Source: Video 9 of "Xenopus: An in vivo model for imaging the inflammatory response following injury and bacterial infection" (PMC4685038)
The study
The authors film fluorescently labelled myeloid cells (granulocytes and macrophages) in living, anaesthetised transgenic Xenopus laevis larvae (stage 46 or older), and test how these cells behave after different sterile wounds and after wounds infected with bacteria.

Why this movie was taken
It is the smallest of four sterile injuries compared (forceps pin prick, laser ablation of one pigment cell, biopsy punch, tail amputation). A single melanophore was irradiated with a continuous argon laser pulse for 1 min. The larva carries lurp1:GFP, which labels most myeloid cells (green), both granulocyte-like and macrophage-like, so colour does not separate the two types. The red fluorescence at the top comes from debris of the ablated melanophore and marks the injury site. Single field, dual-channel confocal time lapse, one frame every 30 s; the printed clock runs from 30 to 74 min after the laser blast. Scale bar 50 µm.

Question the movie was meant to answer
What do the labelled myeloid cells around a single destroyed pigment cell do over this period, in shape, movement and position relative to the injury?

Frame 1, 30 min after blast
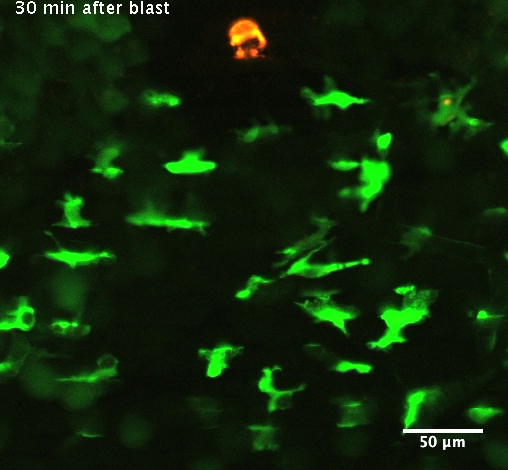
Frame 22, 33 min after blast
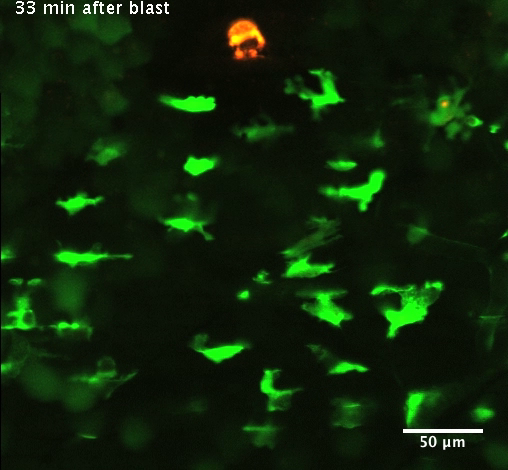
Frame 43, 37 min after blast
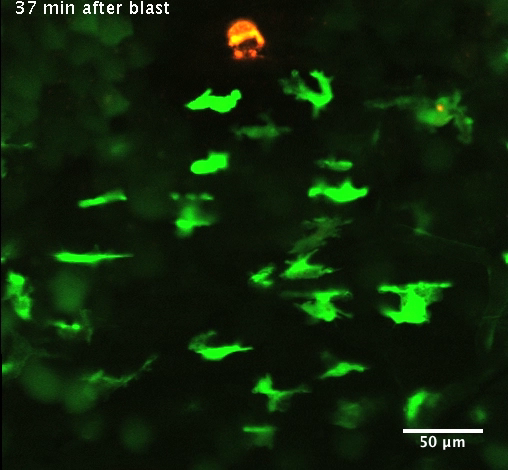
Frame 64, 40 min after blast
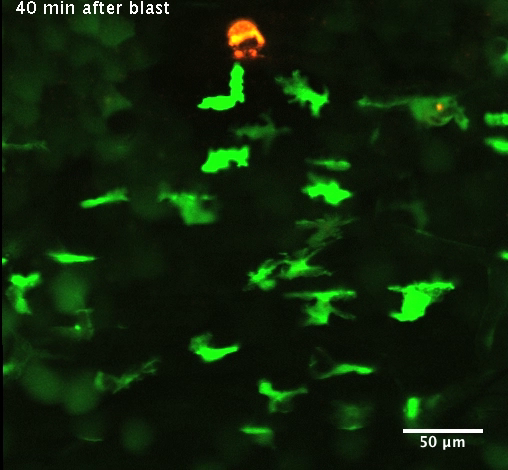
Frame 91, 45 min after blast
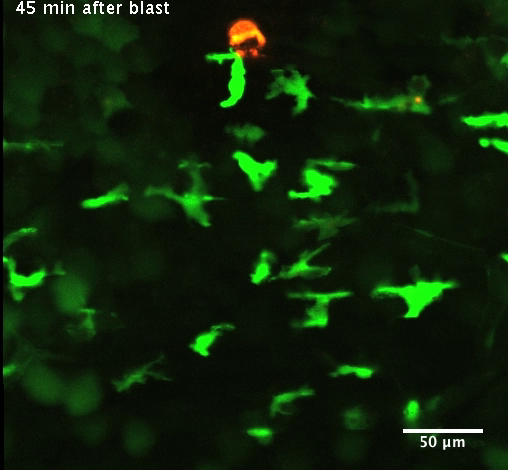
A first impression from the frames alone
Myeloid cells sit on a ladder of parallel tracks about 20 µm apart and step from rung to rung. Seen: rods, T-bars, C-limb tips and small feet of unrelated cells fall repeatedly on the same few parallel lines, and a line left by one cell is later used by another. By eye, neighbouring lines are about 19-22 µm apart. The C-shaped cell (45-55 min) has one limb on each of two adjacent lines. T-cells bridge from one line to the next and then collapse onto it. The compact cell puts its foot on one line while its body reaches toward the next. Known: larval tail muscle consists of parallel fibres, and leukocytes often follow tissue boundaries. Inference: cells crawl quickly in grooves between fibres and cross fibres by a discrete reach, bar and pull cycle. The first visitor's 90° turn and its sideways process could then be an ordinary rung crossing, which weakens that turn as evidence for chemotaxis. The gap nearest the remnant looks wider than 20 µm, so the spacing may not be uniform. The notes mention bars and a shared axis, but not the periodicity.

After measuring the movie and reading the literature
Immune cells align with and cross muscle fibres
In the tail of one tadpole, immune cells near a tiny laser wound lie mostly along the muscle-fibre direction, and five hand-picked cells were seen bridging and crossing sideways by about one fibre width, but the levels they used did not form one regular ladder across the field.

The regular ladder the first reader described is not established. A comb test on 49 bar positions gives p=0.30, thirds of the field do not line up, and separating myotomes does not rescue it (p=0.11 and 0.16). The time-summed profile has peaks at 32, 61 and 93 px, but a few large objects contribute heavily.

What remains is local. Myeloid cells share a near-horizontal axis: 42% of ridge signal lies within 15° of it. Bars stacked in the same column are 15-21 µm apart more often than jittered positions predict (20 pairs against about 10 in the main bin, p=0.001; p=0.001-0.006 across column widths). That window was chosen after seeing the data, and some bars belong to one cell.

Sideways stepping is seen by eye in five hand-picked cells. A T-shaped cell puts a bar on the next level, brings its body over, and repeats. C- and I-shaped cells hold two levels, then collapse onto the upper one. Five of six steps are 15-21 µm; the sixth, about 26 µm, is larger and goes away from the wound. Four of the five cells go toward it. A sixth climbing cell lies at the mapped segment boundary and was excluded. Cells that did not cross were not counted, so no frequency follows. Faster movement in grooves is weakly supported: motion is 1.65 times greater along than across, shape change included.

Fig. 3C supplies anatomy: horizontal muscle fibres, one masked and about 15 µm wide by my measurement, and oblique intersomitic spaces. Just below the hand-mapped lower space, 34-44% of ridges are oblique; just above it only 12% are and the tilt reverses, while the farthest zone has 23%. The boundary effect is therefore one-sided. In video 14, 52% of elongated objects over muscle follow the fibres against 22% in fin, from repeated views of the same cells.

I infer that muscle sets the orientation, and that some cells bridge one fibre to cross. The second step is untested: no image has fibre borders and cells at matched depth, and cell size alone could favour such gaps. Whether crossing weakens the evidence for chemotaxis was not tested.

Fig. 3 shows the fibres, but searched passages of the paper do not discuss alignment or stepping. The nearest opened paper reports zebrafish muscle progenitors moving along and lying between fibres. What is left as new is the cell type and the stepwise crossing, in one larva. Phalloidin or second-harmonic imaging with GFP in one stack would decide it.

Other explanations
1. Gap set by cell size, not by tracks (0.3). Bridging cells span 15-30 µm, so T, I and C shapes alone could produce the preferred gap. Not excluded; the one clear case of a level re-used by a second cell is weak evidence against.
2. Chance and selection for the spacing (0.15). The comb fails and the window was post hoc; in-column excess (p=0.001-0.006) speaks against.
3. Collagen, nerve or capillary lines running with the fibres (0.15). Not separable without staining.
4. Scan or compression artefact (0.03). Oblique cells share the frames, bars last for minutes, and fibres are horizontal in Fig. 3C.
5. Chemotaxis without a scaffold (0.03). Does not predict flat bars along the fibres. Chemotaxis with a scaffold remains open: 4 of 5 crossing cells moved toward the wound, too few and too selected to test.

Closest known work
Nearest opened: PMC4548158 (passages). Zebrafish pax7a:GFP muscle progenitors move along or adjacent to muscle fibres, are elongated in fibre orientation and lie between myofibres. Same geometry; different cell type and animal. Left as new: myeloid cells, and sideways steps of about one fibre width.
PMC10508982 (opened, passages): muscle stem cells extend a process into the myotome, then leave the myoseptum toward an injury. Same extend-then-move order; different cell type.
PMC4685038 (opened): source; shows the fibres, no alignment analysis found.
PMC5394287 (listing only, not opened): contact guidance on aligned matrix. PMC12889812 (listing only, not opened): neutrophils pushing through epithelium.
Nine searches found no paper on leukocytes crossing fibres one at a time; they cover only titles and abstracts of open papers.

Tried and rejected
Field-wide comb (p=0.30) and by-myotome comb (p=0.11, 0.16): no regular ladder. Zero-lag agreement between thirds of the field: none. Static striation in the movie background: none clear. Phase correlation on background cells gave implausible jumps; the remnant was used for drift. Early and late profiles agree (r=0.44 at zero lag), but many cells stay in place, so this does not show re-use. The claim that rung crossing weakens the first visitor's turn as chemotaxis is unsupported: that turn was not tested. The x~250 cell was dropped from the crossing count because it lies at the mapped segment boundary.

